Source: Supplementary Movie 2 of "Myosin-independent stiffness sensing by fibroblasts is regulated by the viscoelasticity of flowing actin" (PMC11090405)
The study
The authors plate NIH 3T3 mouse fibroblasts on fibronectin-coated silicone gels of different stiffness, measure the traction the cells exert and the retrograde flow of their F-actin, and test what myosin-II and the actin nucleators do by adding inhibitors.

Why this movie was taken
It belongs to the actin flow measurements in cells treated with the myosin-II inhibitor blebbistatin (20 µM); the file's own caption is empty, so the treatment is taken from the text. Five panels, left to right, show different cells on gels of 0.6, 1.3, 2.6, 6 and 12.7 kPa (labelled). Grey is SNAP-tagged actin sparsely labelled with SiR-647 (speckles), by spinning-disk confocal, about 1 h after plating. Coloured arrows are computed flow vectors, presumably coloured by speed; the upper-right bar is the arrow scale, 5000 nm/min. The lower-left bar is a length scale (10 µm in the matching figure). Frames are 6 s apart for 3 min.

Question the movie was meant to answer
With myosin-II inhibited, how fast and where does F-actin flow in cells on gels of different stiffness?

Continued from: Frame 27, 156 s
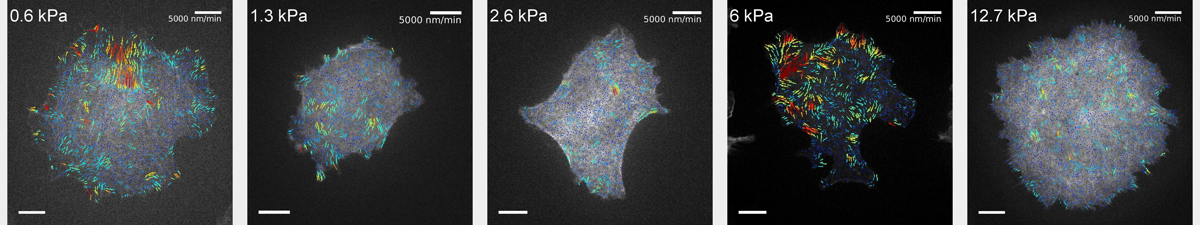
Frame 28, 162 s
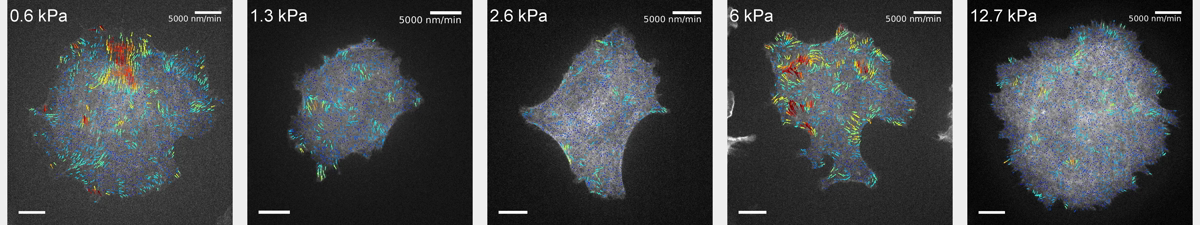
With myosin-II inhibited, the 6 kPa cell keeps its fastest actin flow in the upper lobes and the flank beside the lower extension. Moderate interior vectors stand out less as the grey image brightens again, but they slow only slightly, so this is mainly a change in visibility. The very fast patch behind one upper lobe breaks into smaller groups with different headings, so the aligned motion there was brief. The flank patches stay in place, though overlapping estimates could carry them for a few frames. A new fast patch appears behind another lobe, and moderate, roughly aligned vectors gather beside the concave edge at the base of the lower extension, so that edge is not always quiet.

The 0.6 kPa cell keeps its main inward stream, now about as fast 20 µm inside the edge as nearer to it, while the edge itself has drawn in by roughly 2 µm. Such deep, fast flow behind a depleted edge fits network recoil or residual contraction at least as well as pushing by polymerisation. Moderate flow along its lower flank continues, consistent with local polymerisation. The 1.3 kPa cell loses many scattered interior vectors; the 2.6 and 12.7 kPa cells stay mostly slow.

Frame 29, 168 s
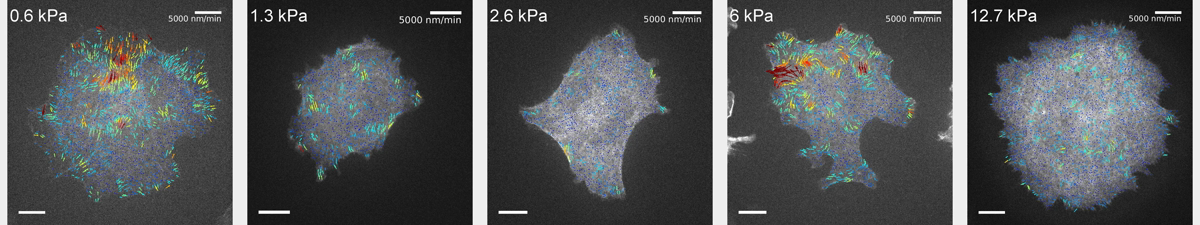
With myosin-II inhibited, the 6 kPa cell now concentrates its fastest actin flow at the side margin of its upper lobes, where long, nearly parallel vectors run between the edge and several micrometres inside it. Unlike the earlier patches of mixed heading, this resembles a sheet pushed by edge polymerisation, although a ruffle could add speed, and vectors that project a little past the outline suggest that some are mismatched. The very fast flank patches just below break into slower vectors with different headings, and the moderate group beside the concave edge mostly disappears, so both were brief. Moderate vectors align along the foot of the lower extension.

The 0.6 kPa cell keeps its main inward stream, fast from several micrometres behind the edge to about 26 µm inside it, and flow returns in the lobe beside it. The sector's edge has drawn in by about 2.3 µm, and its bright actin rim is gone, so this is no longer a balance of assembly and outflow. The 1.3 kPa cell gains moderate vectors near its margin and tips, without a single stream. The 2.6 kPa cell has only small fast patches, and the 12.7 kPa cell stays mostly slow.

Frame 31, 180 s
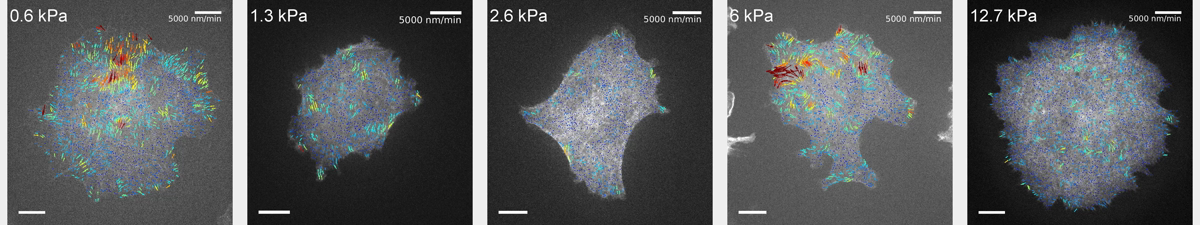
The cells give no new flow information over these last 12 s: the vector fields of all five are unchanged from 168 s, although the grey images still flicker. The tracking window has probably run out of later frames, so the last estimate is repeated, much as the first was at 0 and 6 s. The 6 kPa cell's aligned stream at its side margin therefore cannot be called persistent, and the 0.6 kPa cell's central patch gains no support from staying in place. Straight actin bundles still cross the interior of the 0.6 kPa cell near its flank, so some bundled actin remains with myosin-II inhibited.

Over the whole movie, the other four cells roughly hold their outlines, but the 0.6 kPa cell's main sector draws in by about 2.7 µm, loses its bright rim and thins over the outer 9 µm or so while the flow behind it continues. Its main sector and the 6 kPa cell's upper lobes kept returning to fast flow, while actin in the other three stayed mostly slow. Polymerisation probably drives much of this flow, but the depleted sector suggests that recoil or residual myosin activity also pulls. Speed does not follow stiffness in order here, but one cell per gel cannot settle that.

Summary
Fibroblasts polymerise actin at the membrane, whose resistance pushes the network inward, while integrin adhesions act as a clutch that slows it and loads the gel. With myosin-II inhibited, polymerisation probably drives much of the remaining flow. Four cells roughly hold their outlines for 3 min. The 0.6 kPa cell does not: the edge of its main flowing sector draws in by about 2.7 µm, loses its bright actin rim and thins over roughly 9 µm, so outflow there exceeds assembly.

The 0.6 kPa cell first flows inward in the main sector and along its flanks; much of the flank flow fades over the first 40 s. In the main sector, fast flow reaches about 24 µm inward, shortens to about 15 µm by 24 s, briefly deepens at 36 s, and is only about 13 µm deep at 54 to 60 s. A separate deep band appears by 72 s, and flow reaches about 26 µm again at 108 s and through 138 to 168 s, by then starting several micrometres behind the edge. The 6 kPa cell flows fastest in its upper lobes, with interior patches that come and go. Actin in the 1.3, 2.6 and 12.7 kPa cells stays mostly slow, with brief patches.

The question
The movie answers partly. Where: fast flow recurs at protruding margins and lobes, most clearly in the 0.6 and 6 kPa cells (0, 30, 108 and 138 s), and is slow across most interiors. How fast: judged against the arrow scale, the longest vectors suggest roughly 2000 to 2500 nm/min, and most actin moves much more slowly. Arrowheads cannot be resolved, but the inner border of the thinning zone in the 0.6 kPa cell moves inward at 2 to 3 µm/min on average, which supports inward flow at about this speed. In other 3T3 fibroblasts, blebbistatin barely slowed beads carried by edge flow [PMC5299216], in line with a large polymerisation share. Speed does not rise or fall in order with stiffness, but one cell per gel cannot separate stiffness from protrusive state. The vectors do not depend clearly on the flicker of the grey images. Repeated fields at the start and end suggest that each estimate spans about four frames, so patches lasting less than about 20 s could be single mismatches. Without untreated cells here, the movie cannot show how much flow myosin-II normally contributes.

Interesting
First, the 0.6 kPa cell's main sector keeps flowing while its edge empties and draws in (84, 138, 168 s). Falling edge assembly, looser adhesion, elastic recoil or residual contraction could cause this, and focus drift could add to the dimming. I am fairly sure of the retraction, but not its cause. Imaging speckles with paxillin and an Arp2/3 or formin marker, at several blebbistatin doses, would help separate them.

Second, straight bundles cross the 0.6 kPa cell (30, 180 s), and the 2.6 kPa cell keeps bright concave rims. Crosslinkers or residual myosin activity may preserve them. Their presence is fairly clear; how they are maintained is a guess. Laser cutting would test tension, and phospho-myosin light chain staining or α-actinin depletion would test the source.

Third, compact fast patches appear away from the edge, notably in the 6 kPa cell (84, 138 s). They could be dorsal ruffles, local contraction or speckle mismatches; my confidence is low. Faster volumetric imaging would reveal ruffles, and denser labelling with independent tracking would test for mismatches.

